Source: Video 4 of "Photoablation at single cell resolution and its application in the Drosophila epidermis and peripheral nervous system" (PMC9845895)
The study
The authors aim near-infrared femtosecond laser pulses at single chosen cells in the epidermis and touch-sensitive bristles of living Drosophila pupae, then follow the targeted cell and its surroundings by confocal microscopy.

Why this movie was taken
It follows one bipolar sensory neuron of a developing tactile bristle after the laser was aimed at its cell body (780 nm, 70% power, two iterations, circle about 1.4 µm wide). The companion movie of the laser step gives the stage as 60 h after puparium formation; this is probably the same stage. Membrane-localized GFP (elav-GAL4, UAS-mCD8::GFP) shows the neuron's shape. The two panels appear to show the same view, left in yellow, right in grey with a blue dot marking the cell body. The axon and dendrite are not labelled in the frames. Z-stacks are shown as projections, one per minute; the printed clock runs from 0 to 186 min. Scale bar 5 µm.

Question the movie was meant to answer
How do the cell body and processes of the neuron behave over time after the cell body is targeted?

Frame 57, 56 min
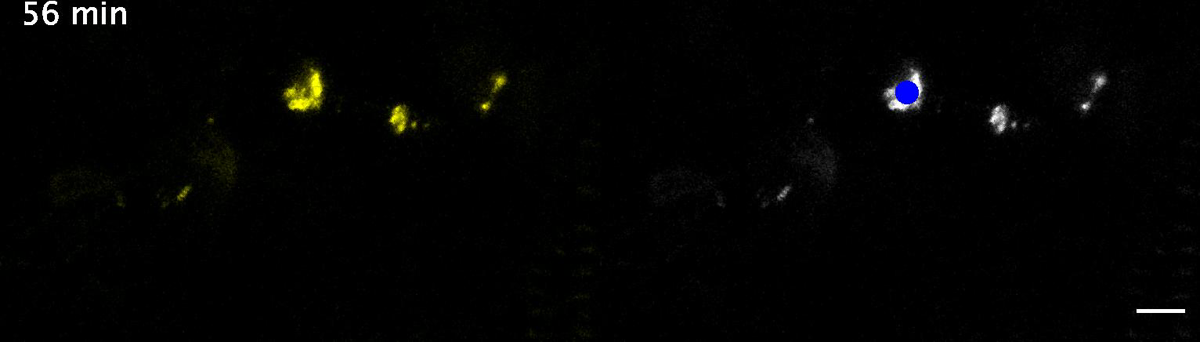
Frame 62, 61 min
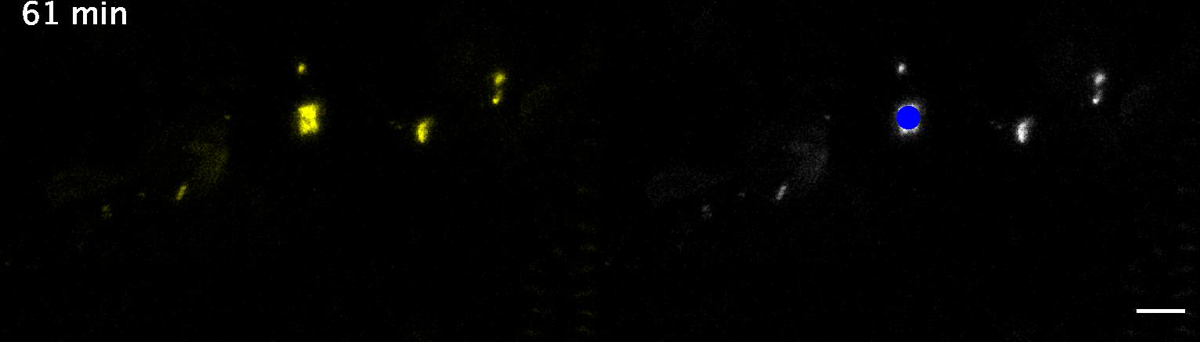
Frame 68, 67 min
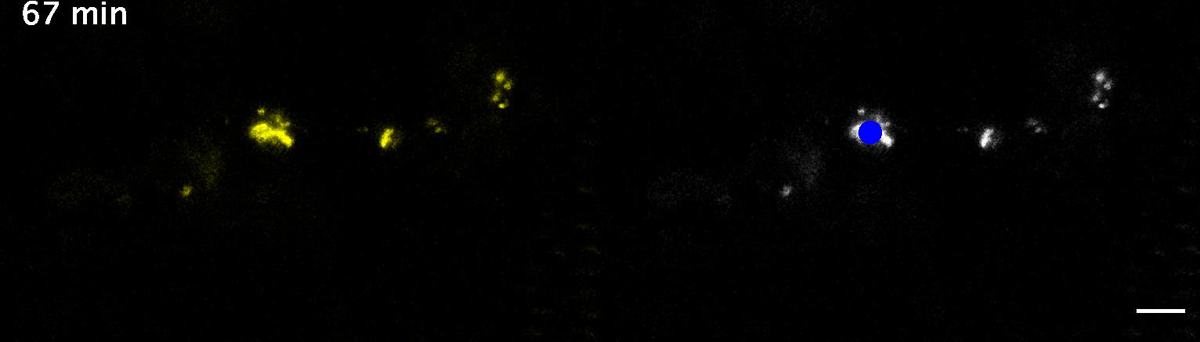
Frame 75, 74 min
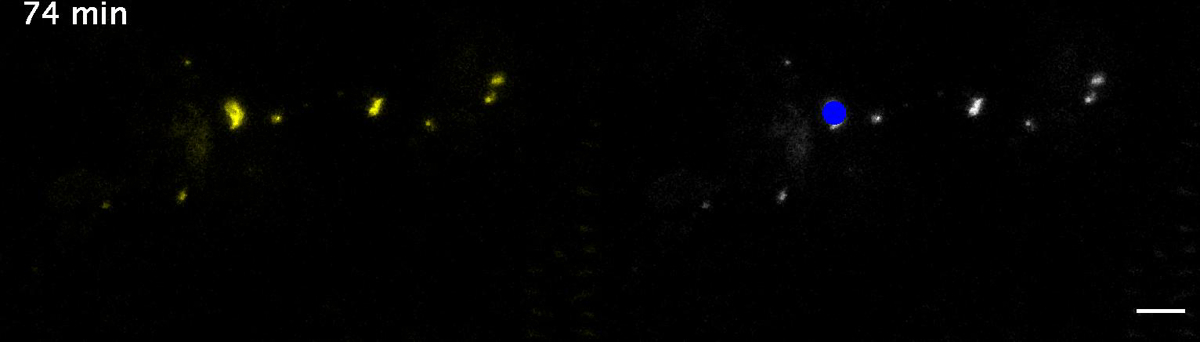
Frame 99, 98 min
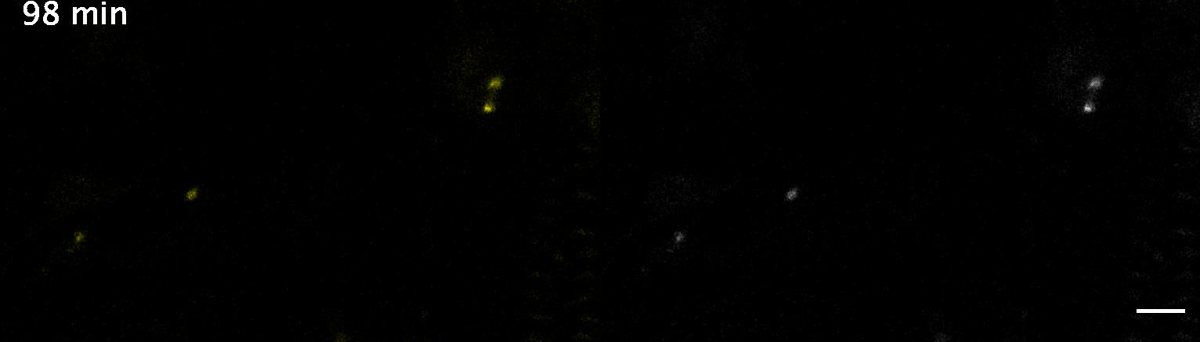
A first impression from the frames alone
The soma remnant and the cell-sized body it rests against vanish together. Seen: from about 71 min the mCD8::GFP soma remnant lies against a dim granular body. It becomes a faint, flattened patch by 85 min, halves between 87 and 89 min, and is gone by 91 min together with that body. The lower-bend axon bead and the dendrite keep their signal. Known: pupal hemocytes take up necrotic debris, and GFP dims in acid compartments. Inference: one cell took the soma and either acidified it or carried it out of the imaged depth. The loss of both bodies favours transport, while fading without visible break-up favours quenching. This would mean a single dead neuron's soma is removed within roughly 90 min of ablation.

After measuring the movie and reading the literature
Dead neuron moves off with a dim body
In one film of one laser-killed touch neuron in a fly pupa, what was left of the cell body began to move in step with a dim, cell-sized body, faded over about 15 minutes, and then both disappeared from view together about 90 minutes into the film, as if a scavenger cell had carried it off, though no scavenger cell was labelled.

No phagocyte marker, pH-stable tag or z-stack exists, so who took the corpse, whether it was engulfed, and whether it was acidified cannot be tested. What follows rests on one neuron in one movie.

When a single touch neuron of the fly pupa is killed by a laser, the remnant of its cell body wanders towards a dim granular body at the first bend of the axon. The reader proposed that the two vanish together because one cell took the soma.

The observation holds. Before about 73 min their movements are unrelated (0.06-0.10, seven steps). From frame 74 to 88 they move together (0.76-0.79, p<0.001); moving masks over a static background give 0.20-0.33 with far smaller steps. Twelve of 14 steps agree in direction, and the match is lost at any lag of one minute or more. The split at frame 74 was chosen after seeing the data. Then, between frames 88 and 92, both go: remnant 39k to 1.3k, dim signal 66k to 3.0k, while axon bead, left neuron and dendrite remain. A microscope fault is therefore unlikely.

Shared motion and a joint end favour a motile carrier (about 78%). The dim area appears within about 5 min of clock zero and is small in Video 3 before and just after the laser, as a recruited cell would be. A second soma fragment leaves beside its own dim body.

The fade is less certain. Over frames 74-88 the remnant falls to 0.42 of its signal while the total dim signal stays at 0.93, which suggests loss of GFP inside a carrier still in view. But the part of the body beside the remnant also falls, to 0.65, and the total is held up by a growing right-hand part. A slow rise out of the imaged depth could explain some or all of the fade (about 38%). The reader's two alternatives, quenching and transport, may both act in sequence; only the joint departure is well supported.

The source paper plots the soma's path and end in the Figure 4 kymographs and reports fragmentation with late loss of the dendrite, but the text I read mentions no phagocyte. No other supplied movie follows an ablated neuron.

The nearest known work shows fly embryonic macrophages taking up corpses, quenching their GFP within about 25 min and staying motile. Single killed cells are engulfed in fly embryo and zebrafish, and pupal hemocytes eat wound debris. What remains new is the cargo, a pupal bristle neuron, and the order of events, once. It is real but ordinary in kind.

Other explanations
1) Exit from the imaged depth explains the fade and the end. For: projection only; the adjacent dim part also fades (0.65); the last 3-4 min look like exit. Against: the remnant fades more (0.42) and keeps compact shape. About 38%.

2) Quenching alone, in place. For: gradual fade. Against: the dim body goes too in 3-4 min, which cargo quenching would not cause. About 7%.

3) Chance neighbour, corpse dissolving by itself. For: dying cells lose signal, and the shaft nucleus of Video 6 shrinks in place with no visible carrier; minute-to-minute detrended intensities of remnant and body are uncorrelated (-0.05). Against: coupled motion and joint end. About 10%.

4) Focus, drift, bleaching, splice or display artefact. Against: bead, left neuron and dendrite are stable across the event. About 2%.

5) Dim body is glow of the remnant. Against: present at the axon bend 73 px away before frame 73 with unrelated motion; its total does not follow the remnant's fade. About 3%.

6) Carrier is epidermal, sheath or glial, or the dim area is two cells (a dark gap splits it at frames 82-89). Not excluded. About 30% for identity.

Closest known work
NEAREST: PMC7612538 (CharON; passages opened). Same: fly macrophages take up corpses (5-7 min), maximal acidification about 25 min, GFP gradually quenches, loaded macrophages stay motile; necrotic wound corpses cleared in 30-60 min. Differs: embryo, marked phagocytes, pH probe. Left as new here: the pupal bristle neuron as cargo and the order attach, fade, depart, in one unmarked case.

PMC7262594 (passages opened): single UV-killed embryonic epithelial cells engulfed by macrophages. Differs: epithelium, embryo.

PMC4553390 (passages opened): microglia engulf single laser-killed zebrafish neurons within 20-30 min. Differs: vertebrate, marked phagocyte.

PMC6101747 (passages opened): pupal hemocytes phagocytose necrotic debris at laser wounds. Differs: wing epithelium.

PMC10104782 (passages opened): same ablation method, neuron and sheath ablated; returned passages give no clearance result.

PMC10952863 (not opened): fly efferocytosis review.

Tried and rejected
Focus jump, bleaching, splice: rejected. Mask artefact in coupling: static field with moving masks gives 0.20-0.33 with tiny steps, borderline p at two widths. Lag test: peak only at zero lag. First coupling test with a loose core gave 0.50 in x and 0.68 in y over 24 steps. Claim that the whole dim body stays steady while the remnant fades: narrowed, because the part beside the remnant fell to 0.65. Defocus: no broadening, but z exit not excluded. Minute-to-minute intensity correlation of remnant and body: -0.05, no help to either reading. Video 6 as a replicate with an RFP marker: nuclei merge in the threshold before frame 17 and no carrier is labelled.

